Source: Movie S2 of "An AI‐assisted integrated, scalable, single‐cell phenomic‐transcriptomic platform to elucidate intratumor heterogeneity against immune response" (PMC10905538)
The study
The authors pair natural killer cells (NK-92MI line) with patient-derived head and neck squamous cell carcinoma (HNSCC) cells in a microfluidic chip with hundreds of small traps, image them live, and use neural networks to score cell type and status. They compare ten HNSCC lines and relate the responses to single-cell gene expression.

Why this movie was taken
It is an example of one trap at an effector-to-tumour ratio of 2:1, meaning two NK-92MI cells held in close contact with one HNSCC cell. The HNSCC line is not stated. Tumour cells carry CellTracker Orange (shown red), NK cells CellTracker Violet (shown blue); a caspase-3/7 reagent in the medium reports apoptosis (green). The grey background is brightfield, showing the PDMS trap. Single panel, cropped to 56 × 72 pixels from a stitched confocal scan; one frame every 20 min for 24 h, 73 frames. Medium is perfused slowly. No scale bar or printed clock.

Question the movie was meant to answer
What happens to the tumour cell and the NK cells while they are held together, and does the caspase-3/7 signal change in either, and when?

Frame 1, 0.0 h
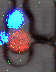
Natural killer cells kill by forming an immune synapse with a target and releasing perforin and granzymes into the cleft. Granzyme B entering the target can activate caspase-3 directly or through mitochondria, and death-receptor ligands such as FasL offer a slower route to the same caspases. NK-92MI cells make their own IL-2, so they need none added, and they lack most inhibitory KIRs, which makes them readily cytotoxic. The trap removes the search step: what is tested is whether contact leads to killing, how fast, and what it costs the effectors.

At the start the HNSCC cell is rounded, as expected of a cell in suspension, and fills the trap mouth. Its CellTracker Orange is retained throughout, so its membrane is probably intact, and the caspase-3/7 reporter shows only isolated specks like those in the cell-free background, so there is no sign of apoptosis. One NK cell lies against it in the channel above and a second touches its flank, though contact alone does not show a working synapse.

Unexpectedly, both NK cells already give signal in the caspase channel, strongest in the upper one. They may have entered apoptosis during labelling or loading, or Violet dye may be bleeding into that channel; one frame cannot separate these.

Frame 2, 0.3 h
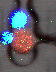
The HNSCC cell has not visibly responded to its first 20 minutes of contact. It stays rounded in the trap mouth, keeps its CellTracker Orange and shows no blebbing or shrinkage. It carries a few more caspase-3/7 specks, but they are scattered and no denser than frame-to-frame noise would allow, so I would not call this activation. The cells' apparent sideways shift is shared by the trap walls, so it is not migration.

In other NK–target pairs, granules can be released within minutes of contact, with caspase activity following over tens of minutes or longer. This silence therefore rules out only a very fast kill. Either no lethal hit has been delivered, or the target is still below its apoptotic threshold.

Both NK cells stay apposed to the target and keep their caspase-channel signal. That steadiness fits caspase reporter activated before imaging, or Violet bleed-through. The flanking cell, now more fully in view, remains the patchier of the two.

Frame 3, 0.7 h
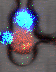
The upper NK cell has shifted across the channel in 20 minutes, from one wall to the other, while the trap walls and the HNSCC cell stayed put. It now reaches obliquely down onto the opposite shoulder of the target, so its contact site has moved. Crawling over the target's surface, as NK cells often do before or between stable synapses, would explain this, but slow perfusion could also roll a loosely held cell. The change of outline slightly favours active movement. Either way, this contact is not yet fixed in place, whereas the flanking NK cell keeps its position.

The caspase-channel signal travels with the upper NK cell at similar strength. If the cell is crawling, advanced apoptosis becomes less likely and Violet bleed-through more so, but one displacement does not settle it.

The HNSCC cell remains rounded and Orange-retaining, without blebbing. Its few caspase-3/7 specks are still too sparse to indicate activation.

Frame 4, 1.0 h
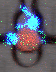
The upper NK cell has changed from a compact body into a branched, spread one, and this now looks like active, probably actin-driven, behaviour. Its body sits on the target's shoulder while one arm runs over the top of the HNSCC cell, another reaches back up the channel, and a patchier strip lies down the target's far flank, apparently its own extension. Slow perfusion would tend to draw a cell out along one axis, so arms in several directions strengthen the case for crawling. This spread widens contact with the target, but does not show granule release.

The caspase-channel signal fills even the thin arms. Many caspase-3/7 reagents label nuclear DNA once cleaved; if this one does, Violet bleed-through becomes the better explanation. Apoptotic cells can also extend processes, so NK death remains possible.

The flanking NK cell stays apposed and compact. The HNSCC cell remains rounded and Orange-retaining, and its caspase-3/7 specks, though scattered more widely, still show no coherent rise.

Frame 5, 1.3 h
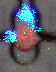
The upper NK cell has pulled in most of its spread arms and withdrawn its body toward the channel neck, giving up much of the broad contact it had at 1.0 h. One tapering process still runs down to the HNSCC cell's shoulder, while the arm over the target's top and the lower part of the flank strip are gone. Extension and retraction within 20 minutes fit a motile cell probing or repositioning, probably through actin and myosin, rather than a settled synapse. Partial detachment can follow a lethal hit, but nothing here shows one.

At the tip of that process, some caspase-channel signal has little Violet with it. Bleed-through explains this poorly, so my leaning toward it should be softened; a fragment or noise against the wall could also contribute.

The HNSCC cell bulges slightly into the vacated space, which suggests it is deformable and less compressed. It keeps its Orange dye, does not bleb and carries only sparse caspase-3/7 specks. The flanking NK cell still holds its contact.

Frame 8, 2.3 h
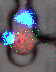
The upper NK cell is still probing rather than settling into one synapse. By 1.7 h it had reached up into the channel neck while its lower lobe swung to the target's shoulder nearer the flanking NK cell. By 2.0 h it had left the neck and straddled the channel, and it is now more compact, leaning toward the opposite shoulder again. These reversals fit active cortical remodelling better than steady flow, and suggest a cell that is still motile.

The caspase-channel patch at its process tip was gone by 1.7 h, so noise or a transient fragment explains it better than local activation, and it should carry little weight against bleed-through.

The flanking NK cell holds its contact, but its caspase-channel signal has become less patchy. This may be rising caspase activity, or a change in focus or shape.

The HNSCC cell stays rounded and Orange-retaining, without clear blebbing. Its Orange now looks more concentrated centrally, but only in this frame, and its caspase-3/7 specks remain sparse, so there is still no evidence of a lethal hit.

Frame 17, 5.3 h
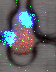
The upper NK cell has stopped probing and settled. It loses its crosswise stretch by about 2.7–3.3 h, then stays a compact oval beside the HNSCC cell's shoulder, shifting only slightly and sending out no new arms. NK cells often stop crawling and round up once a synapse stabilises, so this could be a firmer engagement. Failing motility in a stressed or dying NK cell would look similar, and its unchanged caspase-channel signal cannot distinguish them.

The flanking NK cell keeps its contact. Its caspase-channel signal turned patchy again and then partly filled in, so the smoother look at 2.3 h was probably fluctuation rather than rising caspase activity.

The HNSCC cell has now endured over five hours of contact without visible collapse or blebbing. Its Orange has dimmed gradually, by about a third since the start, with no sudden loss, and the upper NK cell's Violet has weakened too; bleaching or slow dye efflux explains this better than a ruptured membrane. Caspase-3/7 specks over the target vary from frame to frame, while specks also appear outside the cells, so they show no sustained activation. The target may be resisting, repairing sublethal hits, or not being attacked effectively.

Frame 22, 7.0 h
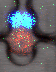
The flanking NK cell has given up its long-held position and moved in beside the upper NK cell, so both now sit on top of the HNSCC cell. The doubled, two-lobed Violet mass and the empty flank fit two adjacent NK cells. The move took under 20 minutes after nearly seven hours in place; active crawling is plausible, but flow or the target's shift could have dislodged it.

Before this, the HNSCC cell sank into the trap pocket by about 6.0 h, stayed there through 6.7 h, then rose back to the mouth and spread into the vacated flank. This reversible deformation shows a compliant cell, probably pushed by pressure or its neighbours. The upper NK cell edged back slightly at 5.7 h, but the clear gap at 6.0 h opened because the target sank away from it. The NK cell then followed it down and had almost closed the gap by 6.3 h. Its engagement was therefore broken mainly by the target's movement and quickly restored, which suggests it can still adhere or crawl, unless both were simply carried by flow.

The HNSCC cell keeps its Orange and shows no sustained caspase-3/7 rise. Signal persisting in both NK cells remains ambiguous, though motility would favour bleed-through.

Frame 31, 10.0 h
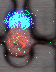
The two NK cells have settled into a stable pair, side by side across the top of the HNSCC cell, and three hours of this shared contact has produced no visible kill. Their contact edge shifts only modestly: one NK cell dips along the target's shoulder around 8.7–9.0 h, the edge is nearly level by 9.3 h, and the dip returns by 10.0 h. This could be cortical activity or passive jostling in a tight space, and sustained contact still does not show granule release.

The HNSCC cell stays rounded at the trap mouth without shrinking or blebbing. Its caspase-3/7 specks fluctuate without a sustained rise. Orange looks more clumped at 10.0 h, but in that frame only. The target is probably resisting, or receiving too little lethal signal.

Both NK cells remain intact and Violet-retaining. Lymphocytes apoptotic since loading would often have fragmented or lost dye by ten hours, so bleed-through gains support, though near-uniform signal could hide a further caspase rise.

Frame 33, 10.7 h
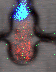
The long-stable arrangement broke between 10.3 and 10.7 h: the HNSCC cell elongated, reaching from the trap pocket's floor up into the channel, while the NK mass withdrew into the neck. At 10.3 h the two NK cells still capped a rounded target, so the change took 20 minutes or less. The simultaneous movement could be a pressure change or active reshaping by the tumour cell. Only about half the earlier Violet area remains in view; the missing NK cell may have moved up beyond the crop or be stacked with its partner.

Orange is now dense in the HNSCC cell's pocket end but faint and uneven toward the NK cells. Stretching into a thinner layer would do this; early membrane damage with dye loss is a rival worth watching, since the weak end faces the NK cells. Caspase-3/7 specks over the target have not increased, so nothing indicates apoptosis yet. The signal in the remaining NK mass still tracks Violet.

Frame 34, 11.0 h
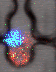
The HNSCC cell has pulled back from the channel into the trap pocket, and the NK mass has dropped from the neck to one flank at the trap mouth, restoring close contact. Within 20 minutes this reverses the stretch seen at 10.7 h, so the target remains deformable and has suffered no visible collapse. A pressure change could have moved both cells together; NK crawling and tumour-cell contraction are alternatives.

Orange is again well retained in the pocket and also fills the part rising beside the NK mass, so thinning by stretch explains the earlier faint end better than dye leakage. Caspase-3/7 specks, with a small cluster in the pocket, are only marginally more numerous than before, not yet activation.

The neck is now empty and the Violet mass is about one NK cell in size, so the other has probably left the view, although stacking remains possible. Its caspase-channel signal is patchier, as the flanking cell's was earlier, but focus or a change of thickness could do this, so its identity is uncertain.

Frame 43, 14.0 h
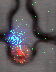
The HNSCC cell has become smaller and denser, the first lasting change that could signal injury. By 11.3 h it had withdrawn its arm from beside the NK mass and rounded up in the pocket; by about 12.7 h its visible profile was nearly half that at 10.3 h, and it has stayed so. Its interior darkens in brightfield from about 11.7 h, most deeply near 12.7–13.3 h, with a sharp upper edge, then partly lightens by 14.0 h. Its Orange gathers centrally but gains little brightness per area, as some dye loss, or part of the cell lying out of focus, would give. Volume loss and condensation before death would fit; compression or altered focus could look similar. Caspase-3/7 specks are slightly denser over the smaller cell but form no cluster, so apoptosis is not shown.

The Violet mass spread across the channel by 11.3 h into a dense lobe against the target and a fainter one beside it. Its total Violet is less than half that of the earlier pair and its brightness per area has fallen, whereas stacked cells should look brighter. One thinly spread NK cell is therefore likelier than two, and the other has probably left the view. Caspase-channel signal is sparse where Violet is faint, again favouring bleed-through. The dense lobe keeps contact, and by 13.7–14.0 h a short extension overlaps the target, possibly renewed probing.

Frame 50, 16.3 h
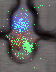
The HNSCC cell is now dying, with the first convincing caspase-3/7 activation after about 16 hours of contact. Through 15.3 h it stayed small and rounded and kept its remaining Orange, though its dark interior had lightened and its Orange evened out. A faint reporter cluster appeared at 15.7 h on the side away from the dense NK lobe, was clear by 16.0 h, and is now a compact, intense patch without Violet, so bleed-through cannot explain it. If the reporter binds DNA, the patch is probably the nucleus rather than local caspase activity.

Orange fell by more than half between 15.3 and 16.3 h. Meanwhile a pale, round-edged body appeared small at the pocket floor at 16.0 h and is larger now, with scattered reporter specks inside, far more than in the empty pocket earlier. This looks like a swelling bleb, though medium filling a vacated space is not excluded. Swelling with dye loss suggests the membrane is failing almost as caspases switch on, as granule-mediated killing can do; delayed death-receptor signalling or stress from confinement is possible.

The NK mass spread over the target at 16.0 h, then rose up the channel by about as much as the corpse did, so displacement from below explains its move better than detachment alone. Its caspase-channel signal still tracks Violet, showing no new rise.

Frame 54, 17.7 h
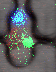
The HNSCC cell's apoptosis has become a sustained, probably irreversible state: its caspase-3/7 signal has now persisted through every frame for about two hours. The reporter patch stays one compact body, rounding up and shifting from the pocket toward the trap mouth by 17.7 h. If the reagent binds DNA, this fits a condensed nucleus that has not visibly fragmented.

The sharp loss of Orange has stopped: what remains lies mostly beside the patch and shows no further fall since 16.3 h, as expected of dye bound to proteins held in the corpse. Below, the pale region has grown from a small body at the pocket floor to fill most of the pocket, while its caspase specks dwindle. Its rounded growth and specks fit a swelling, cytoplasm-poor bleb, as in secondary necrosis, though medium drawn in beneath a rising corpse would give a similar pale space.

The corpse and the NK mass have both been carried up the channel, and the NK mass compacts below the neck, leaving little contact with the dying target. The swelling below may have pushed it there, but NK cells often detach once targets become apoptotic, so both could contribute. Its caspase-channel signal concentrates along with Violet, so separate NK activation is not shown.

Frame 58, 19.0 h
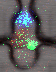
The HNSCC cell changes little over these 80 minutes, late in its death, but its caspase-3/7 signal is no longer growing and may have begun to fall. The patch stays one compact body at the side of the trap mouth, as strong at 18.3 h as at 17.7 h; at 18.7 and 19.0 h about a fifth fewer reporter points remain over the corpse. Two frames could reflect tilt or focus, or could be the first loss of reporter. Cleaved reporter bound to DNA would persist even after caspase activity fell, so the signal need not mean ongoing proteolysis. Nothing shows the presumed nucleus breaking into separate bodies.

Residual Orange fluctuates without a clear further fall, which fits dye bound to proteins held in the corpse. The pale pocket region keeps its boundary and does not visibly expand, so swelling has stopped if this is a bleb.

The NK mass stays near the neck, changing shape modestly and touching only the corpse's upper end, with no renewed broad engagement. Its caspase-channel signal becomes patchier, then partly refills, so no sustained NK activation is evident.

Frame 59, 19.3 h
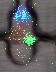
The dying HNSCC cell changes little in these 20 minutes: allowing for the shift it shares with the trap walls, neither the corpse nor the NK mass has clearly moved. The caspase-3/7 patch now has a ragged edge and has not regained its 18.3 h extent. About a quarter of the reporter points present then are gone, so a slow loss of reporter is becoming likelier than focus or tilt alone. It is still one body, with no separate fragments; the loose specks at its margin resemble those seen elsewhere. If the reporter is bound to DNA, its persistence says much of the chromatin is still held together, not that caspases are still active.

Orange beside the patch is a little fainter, but within its recent fluctuation. The pale pocket region keeps its boundary, so there is still no sign of further swelling or rupture.

The NK mass stays compact below the neck without renewed engagement. Its caspase-channel signal is somewhat sparser while Violet persists, which argues against rising NK apoptosis, though this channel has flickered similarly before.

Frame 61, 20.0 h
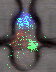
The dead or dying HNSCC cell is slowly losing reporter, and the NK mass makes no clear move of its own: once the shift shared with the trap walls is discounted, both keep their places. Just over four hours after its first appearance, the caspase-3/7 signal is still one ragged-edged body with no separate fragments, but it holds about 30% fewer reporter points than at 17.7–18.3 h and has not recovered in any frame since. If the reporter is bound to DNA, the nucleus has probably stayed in one piece while some DNA or reporter is lost; the signal cannot show whether caspases are still working. Orange remains thin beside it without a further fall, and the pale pocket region keeps its boundary.

The NK mass retains Violet while the target has lost most of its Orange, which suggests NK membranes remain largely intact. Its caspase-channel signal fills in at 19.7 h and is patchier again by 20.0 h, so this is fluctuation rather than activation. Its stillness could be rest after disengagement, confinement or declining health; these frames cannot separate them.

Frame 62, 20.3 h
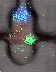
The dead or dying HNSCC cell goes on losing caspase-3/7 reporter, while the NK mass does not visibly change state. Both moved only with the trap walls, so the NK cells have neither re-engaged the corpse nor backed further into the neck. The target's reporter patch keeps its place as one ragged body, but it is sparser than 20 minutes earlier and holds a little over half the reporter points of 17.7–18.3 h. Its Orange stays thin but steady, and the pale pocket region keeps its edge, giving no sign of fragmentation or fresh rupture. Reporter is thus being lost without fresh loss of the bound dye.

The NK mass again shows a more broken caspase-channel signal, spread a little more widely, over persistent Violet. This is within its usual flicker. The contrast with the target is informative: the corpse's signal rose late, without Violet, and is now declining, whereas the NK signal flickers around a level set by its Violet. That fits bleed-through better than NK apoptosis, without excluding weak caspase activity.

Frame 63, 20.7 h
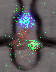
Neither partner moves in these 20 minutes: the NK mass and the dead or dying HNSCC cell shift together with the trap walls and keep their places relative to each other. The NK mass still sits below the neck, with only a thin, weakly labelled zone between it and the corpse's remaining Orange, so no new engagement is visible.

The NK caspase-channel signal, broken up at 20.3 h, has refilled into a denser central patch where Violet is strongest. This repeats its earlier flicker and again fits bleed-through or weak, steady reporter. A real late rise in NK caspase activity would have to persist over the coming frames.

The corpse's caspase-3/7 patch is looser, with a small gap inside, but holds about as much reporter as at 20.3 h. Coming after two hours of gradual decline, the looseness probably reflects DNA loss, chromatin loosening or escaping reporter more than focus or noise, since Orange and the NK signal in the same frames have not faded. No separate fragments have formed. Orange and the pale pocket region are essentially unchanged.

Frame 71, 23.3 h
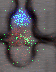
The dead or dying HNSCC cell has lost most of its caspase-3/7 signal. The slow decline already under way continues: the reporter patch is looser but still distinct at 21.0 h, thins further through 22.0–22.7 h, then stays sparse through 23.3 h at about a third of its 17.7–18.3 h extent. Reporter bound to DNA should outlast caspase activity, so the decline probably reflects DNA degradation, chromatin loosening or reporter escaping through a failed membrane, as in secondary necrosis. Bleaching could contribute. A change of focus is less likely, because the corpse's Orange and the NK mass's caspase-channel signal stay level over the same frames. No separate apoptotic bodies appear, and the thin Orange persists, as expected of protein-bound dye. Fading here does not mean recovery.

The NK mass keeps its place below the neck and its Violet, without sustained re-engagement. Its caspase-channel signal fills out and breaks up from frame to frame without a trend, so the refilling at 20.7 h has not become lasting activation. Bleed-through remains the better reading, with low caspase activity not excluded.

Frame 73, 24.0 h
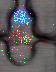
The dead or dying HNSCC cell ends the movie in a weakened but persistent caspase-positive state. Its reporter patch is slightly denser at 23.7 h and loose again at 24.0 h, holding the low level reached near 22.7 h, so the loss of reporter has levelled off. Enough stays in one place to suggest that some of the presumed nucleus remains, without visible apoptotic bodies. Thin Orange and the pale region's edge persist, so the corpse is not visibly cleared.

The NK mass still sits below the neck, with the same size, place and Violet as over the last several hours, and sends no new protrusion into the neck. Its caspase-channel signal fills in and partly breaks up again, showing no sustained late rise. From the first frame to the last, that signal follows local Violet strength in much the same proportion, which makes bleed-through much the likeliest source.

Overall, the target's caspase activation began after about 16 hours of contact. NK-mediated killing is likely, but without a target-only control it is not proven. NK membranes appear intact, but whether the NK cell is functional is not shown.

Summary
NK cells kill through contact, delivering granzymes through perforin pores or engaging death receptors; both routes can activate caspase-3/7. This trap enforced contact but did not fix it. From 0 to 2.3 h the upper NK cell extended, retracted and shifted over the HNSCC cell while the other held its flank. The upper cell then settled; the target sank away from it at 6.0 h and rose again, and the two NK cells sat together on the target from 7.0 to 10.3 h. At 10.7–11.0 h target and NK cells shifted abruptly, and from then on less than 60%, later under half, of the pair's Violet remained. The target then shrank in profile by nearly half by 12.7 h and stayed small. Its Orange dimmed gradually early on, without sudden loss until 15.3 h. Caspase-3/7 signal appeared faintly at 15.7 h, was clear by 16.0 h and intense by 16.3 h, as Orange fell by more than half. A pale rounded body grew in the pocket from 16.0 h, probably a swelling bleb, and the corpse and NK mass were carried toward the neck. The reporter patch held until about 18.3 h, then declined slowly, to a little over half by 20.3–20.7 h and about a third from 22.7 h.

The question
The movie answers this partly. For the tumour cell the answer is clear: it lacks caspase activation for about 15–16 h, then becomes caspase-3/7 positive at 15.7–16.3 h, loses most of its remaining Orange, and does not visibly recover by 24.0 h. The patch is free of Violet, so it belongs to the target. NK killing is likely, but confinement or dye stress could contribute without a target-only control. For the NK cells, caspase-channel signal is present from 0.0 h, but it follows local Violet in much the same proportion throughout and never rises on its own. The NK cells of the companion 1:1 and 3:1 traps show it from their first frames too. Bleed-through is therefore much the likeliest source, and no NK apoptosis is shown.

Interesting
First, death followed many hours of contact yet became visible within about 40 minutes. In U-2 OS cells, most NK-92MI kills carried a granzyme B signal, and granule killing was fast, while FasL killing was slow (PMC5216932). Sublethal T-cell hits add up only if closely spaced, under about 50 minutes (PMC8410835). A late effective hit, a late cluster of hits or slow death-receptor signalling could each fit here. One companion target lit up at about 4.7 h (1:1) and another strongly only at about 18 h (3:1), so NK number alone does not set the delay in these single examples. Calcium or perforin-pore imaging, a granzyme B reporter and FasL blockade would separate these.

Second, the target condensed hours before its caspases switched on; the 3:1 target also looks small and dark before its signal. Then Orange fell and the pale body swelled almost as caspases activated, and the reporter later drained from one unfragmented body. This suggests early volume loss, then rapid membrane failure and secondary necrosis. I am confident of the order and less sure of the mechanism. A membrane-impermeant DNA dye plus a nuclear marker, imaged every few minutes, would test it.

Third, the effective ratio at death was probably 1:1, because the Violet lost at 10.7 h never returned and the remainder was dimmer, not brighter as stacked cells would be. Confidence is moderate. Confocal z-stacks, a wider crop and differently labelled NK cells would count them; Violet-only controls would measure bleed-through.

